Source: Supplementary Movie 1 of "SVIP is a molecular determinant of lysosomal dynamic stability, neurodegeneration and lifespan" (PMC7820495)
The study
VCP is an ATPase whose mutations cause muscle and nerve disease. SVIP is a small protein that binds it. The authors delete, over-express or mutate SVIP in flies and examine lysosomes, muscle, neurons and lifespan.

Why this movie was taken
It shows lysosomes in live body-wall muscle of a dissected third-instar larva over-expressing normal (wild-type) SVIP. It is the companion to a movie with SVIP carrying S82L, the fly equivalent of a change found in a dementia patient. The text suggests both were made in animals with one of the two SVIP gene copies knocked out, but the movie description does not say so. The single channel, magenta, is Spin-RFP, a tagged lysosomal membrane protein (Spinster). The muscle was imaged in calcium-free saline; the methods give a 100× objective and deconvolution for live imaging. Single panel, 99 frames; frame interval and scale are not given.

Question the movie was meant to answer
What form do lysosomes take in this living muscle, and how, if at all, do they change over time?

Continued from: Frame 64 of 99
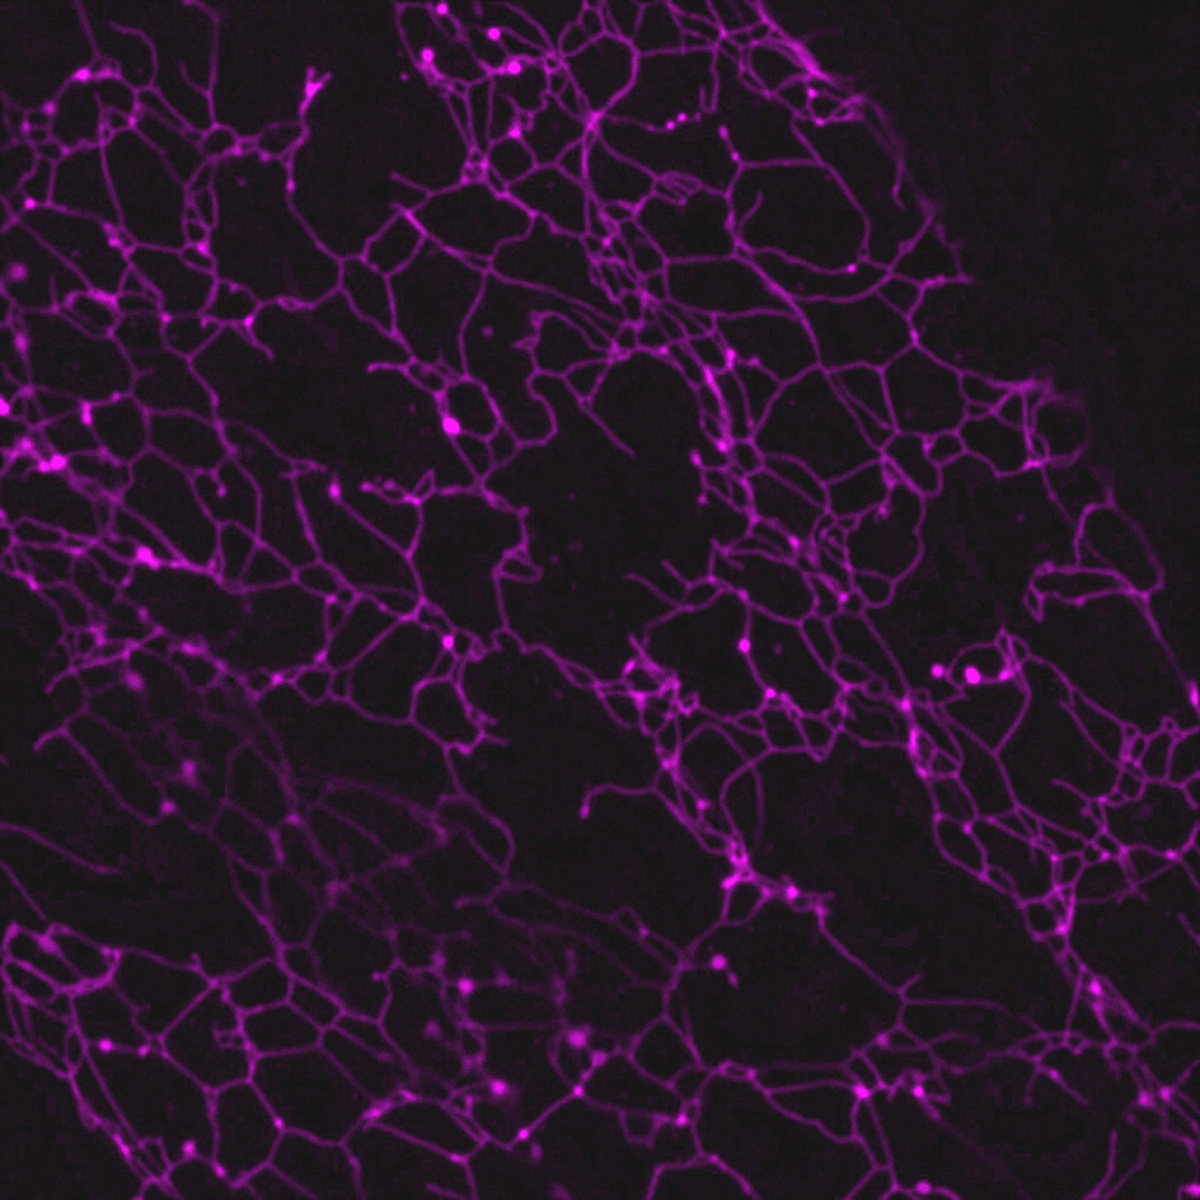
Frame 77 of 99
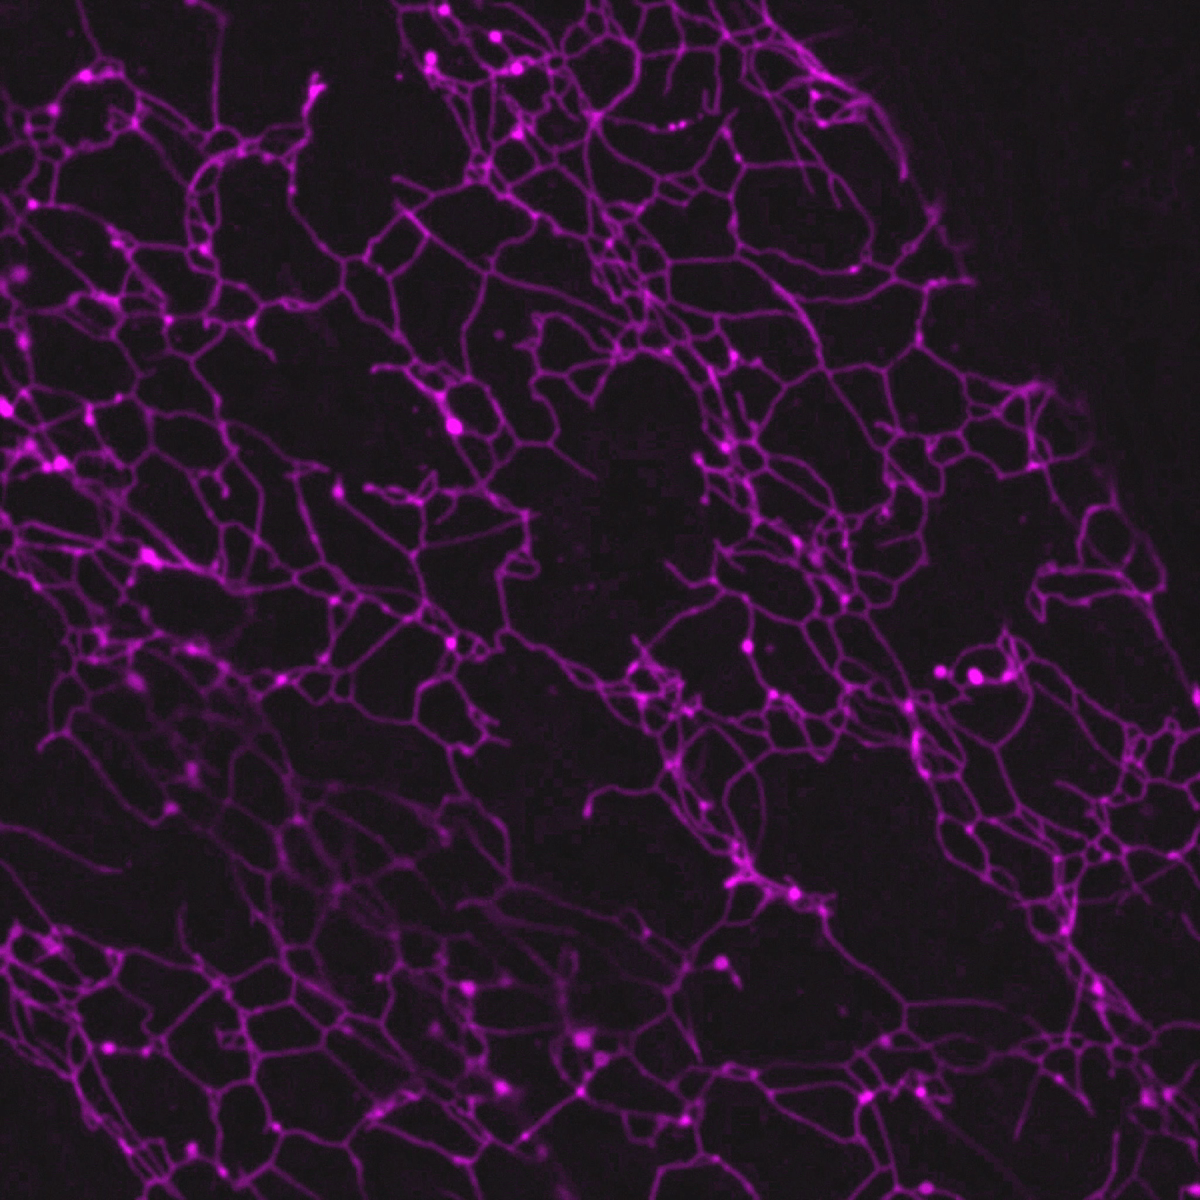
The lysosomal web makes another failed attempt on the mid-fibre gap, then probes it from a new site. The straight tubule from the upper loop lengthens until its tip bends, following the curve used by the hanging tubule that was lost earlier, then withdraws completely within about three frames without reaching the far side. The sprout on the lower border is lost too. Regrowth on the old curve suggests a lasting microtubule track. Later a new tubule leaves the left border and lengthens into the gap. Repeated failure with continued sprouting suggests that anchoring, more than outgrowth, limits bridging here, though whatever fills the gap may also obstruct it.

Beside this gap, in the polygon to its left, a free-ended tubule advances until it appears to meet the opposite border, dividing the polygon. Above the gap, a tubule grows across another polygon and withdraws again. Nearer the edge, a tubule twice bridges a polygon and twice lets go, so apparent contacts can be brief. A bunched, finger-like cluster there opens into simple branches, one of which grows to a neighbouring tubule, probably as motors or tension pull folded membrane out. Toward the upper left, a span disappears, leaving a larger polygon. Most swellings and junctions persist, so local gains and losses still leave the web continuous.

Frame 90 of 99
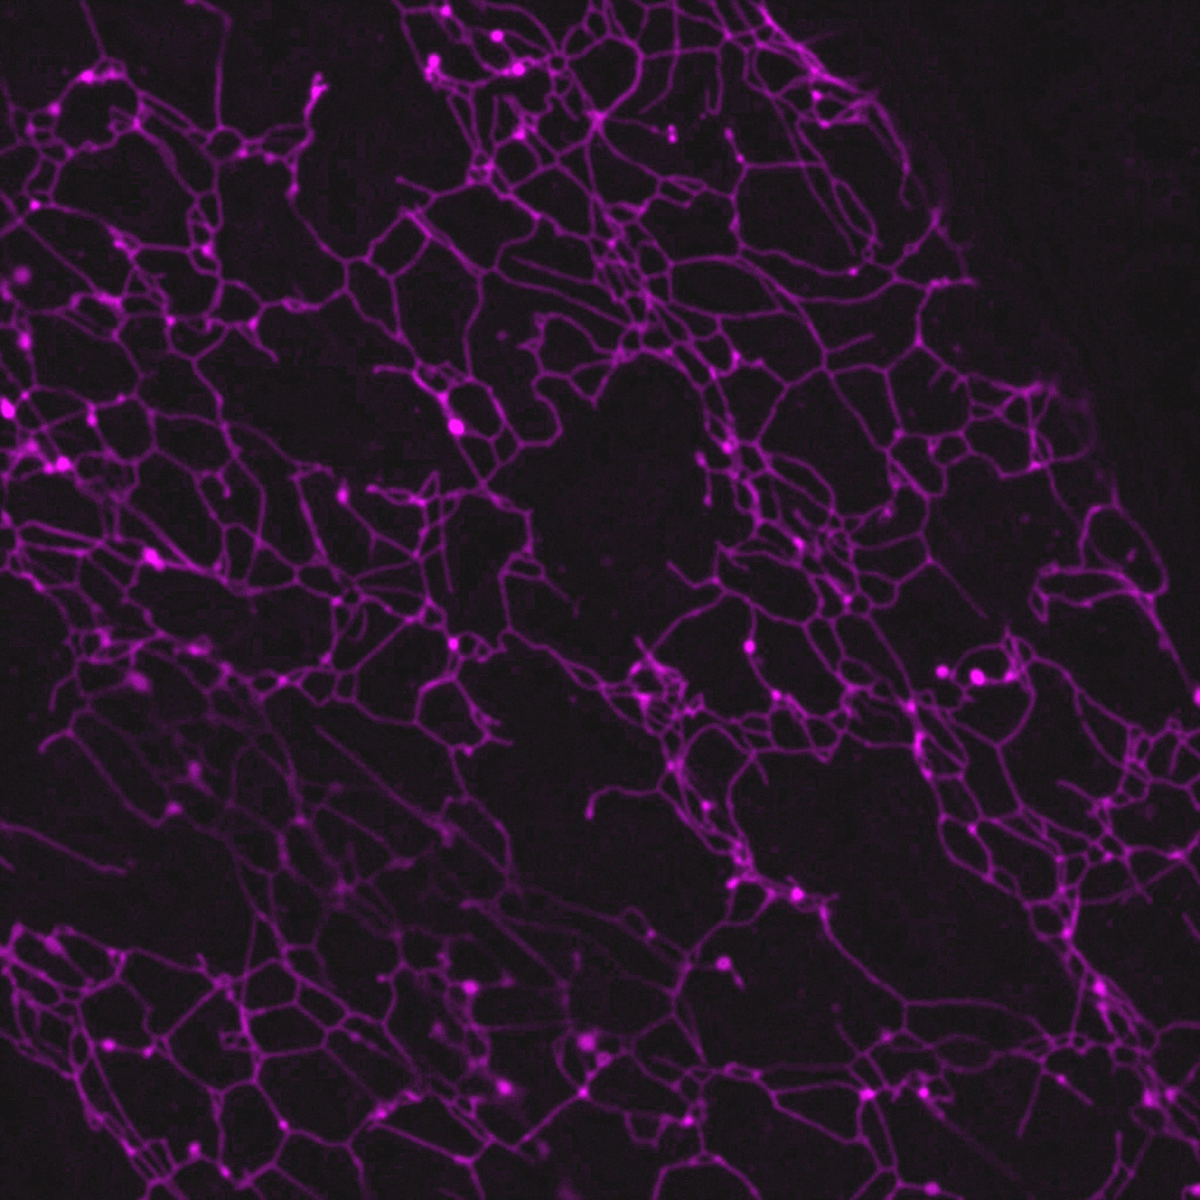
The lysosomal web undoes its latest links around the mid-fibre gap and then probes again from other points. The tubule that had entered from the left border disappears early. In the neighbouring polygon, the dividing span soon releases its far end and draws back, so that contact was probably not a stable fusion. Later a fresh tubule descends within the same polygon, from the upper border and across the line of the lost span, so it is probably using a different track. Another sprouts lower on the gap's left border and lengthens steadily. Neither sprout has a clear lasting link.

Above the gap, a new tubule grows out beside a standing span, from the same place and in the same direction as the one that had just been lost there; below the gap, one side of a loop breaks away, leaving a stub. Closer to the edge, a new tubule crosses to a neighbouring cluster and appears to touch it, shrinks to a stub, then regrows along the same line. Such repeats fit motors reusing existing microtubules, although none are labelled. A beaded tubule nearby shortens as its beads gather into one bright swelling; the small punctum beyond its tip was already separate, so this is not clear fragmentation. Most junctions and swellings persist, so the web remains continuous.

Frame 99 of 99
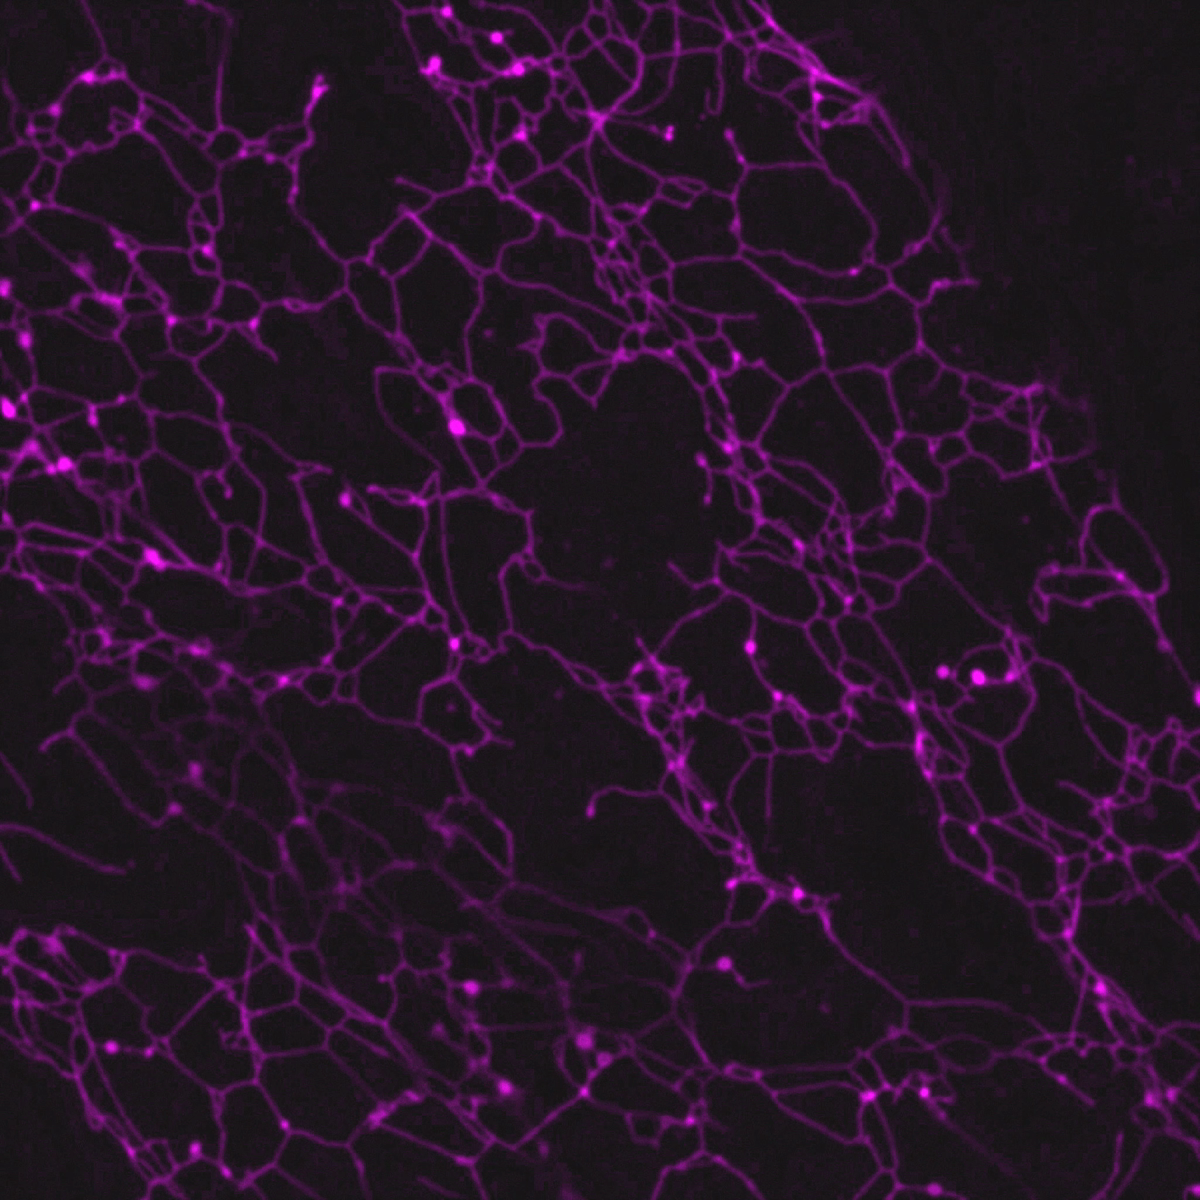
The lysosomal web ends the movie still remodelling, and this time several probing tubules cross their gaps. The fresh tubule in the polygon left of the mid-fibre gap lengthens early until it appears to meet the lower border, dividing the polygon again but along a different line. Next to a bright swelling nearby, a free tip bends, then grows steadily in an arc to the web below, seeming to close a new loop. Nearer the edge, the regrowing tubule reaches the neighbouring cluster again, briefly lets go and returns to it. Motor pulling on curved microtubules could explain the arc; whether these contacts have fused is unknown.

Losses continue alongside. The sprout on the gap's left border swings aside without finding a contact. The free tubule above the gap is briefly linked by a short side branch to the span beneath it and then disappears, and a long unattached tubule deeper in the fibre withdraws, regrows and is lost.

Across the movie, most swellings and junctions persist while links between them come and go, so with wild-type SVIP over-expressed this fibre keeps a continuous, dynamic tubular network. The movie alone cannot show that SVIP is responsible.

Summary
The lysosomes of this larval muscle fibre form a connected web of membrane tubules, outlined by Spin-RFP, in which long-lived junctions and swellings hold shorter-lived links. About nine-tenths of the web present in frame 1 still coincides with tubules in frame 99, while roughly 5% of its length is lost and 5% gained between successive notes. A free tubule below mid-fibre bridges its gap by frame 5; by frame 51 it is free again, with a small bulb. The mid-fibre gap is probed through much of the movie: a hanging tubule repeatedly shortens and regrows (frames 1–39), two opposed tubules overlap without visibly merging (frames 30–39), and later probes also withdraw (frames 49–79). Around frames 44–63 a thickened end deeper in the fibre sends out a long tubule and takes it back. Tips usually withdraw two to three times faster than they grow. Motors on microtubules probably pull tubules out; membrane tension, or motors pulling the other way, may withdraw them once attachment fails. Gains and losses roughly balance, leaving the web continuous, which could help spread membrane and contents through a large cell.

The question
In this muscle the lysosomes take the form of an extended tubular network with scattered swellings and few separate puncta (frames 1, 25, 51, 77 and 99). They change by local extension, retraction, contact and detachment, clearest around frames 12, 38, 64, 90 and 99, without general fragmentation or collapse. The movie answers the descriptive question clearly for this fibre over the recorded period. It answers only partly how the changes happen: contacts need not be fusions, some tubules may leave focus, and absolute rates lack a time scale. Spin-RFP on persistent tubules dims by about 60%, probably from bleaching, so faint losses are less certain. In the companion S82L movie the lysosomes are mostly separate swellings, puncta and short tubules from its first frame, some still moving. That contrast fits a role for SVIP, but one fibre of each, without the unmodified control, cannot prove it. Similar extension, retraction and side sprouting are known in larval muscle without added SVIP (PMC4574298).

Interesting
First, tubules regrow along paths they have used before: the hanging tubule follows one curve through several cycles (frames 1–38), and after it is lost another takes that curve (frames 61–66). Tubules near the edge do the same (frames 29–45 and 80–92). The repetition is clear; long-lived microtubule tracks are the likely cause. Imaging microtubules with Spin-RFP, then depolymerising them, would test it.

Second, touching is often not joining. Two opposed tubules slide past each other in the mid-fibre gap and later withdraw, and several apparent bridges let go within a few frames (near the edge, frames 68–76 and 84–86). I am fairly sure of the behaviour, less sure that fusion failed. Photoactivating a membrane or lumenal marker on one side would test continuity.

Third, free ends differ in stability. Many sprouts vanish, but a long free tubule at the left lasts the whole movie, and the bulbed one below mid-fibre stays from about frame 51 to the end. Stable tips may be tethered; that is a guess. The thickened end does not measurably shrink or dim while its tubule grows, so a local membrane store is not shown. Imaging ER contact sites, and measuring Spin-RFP in end and tubule in volumes, would test both ideas.

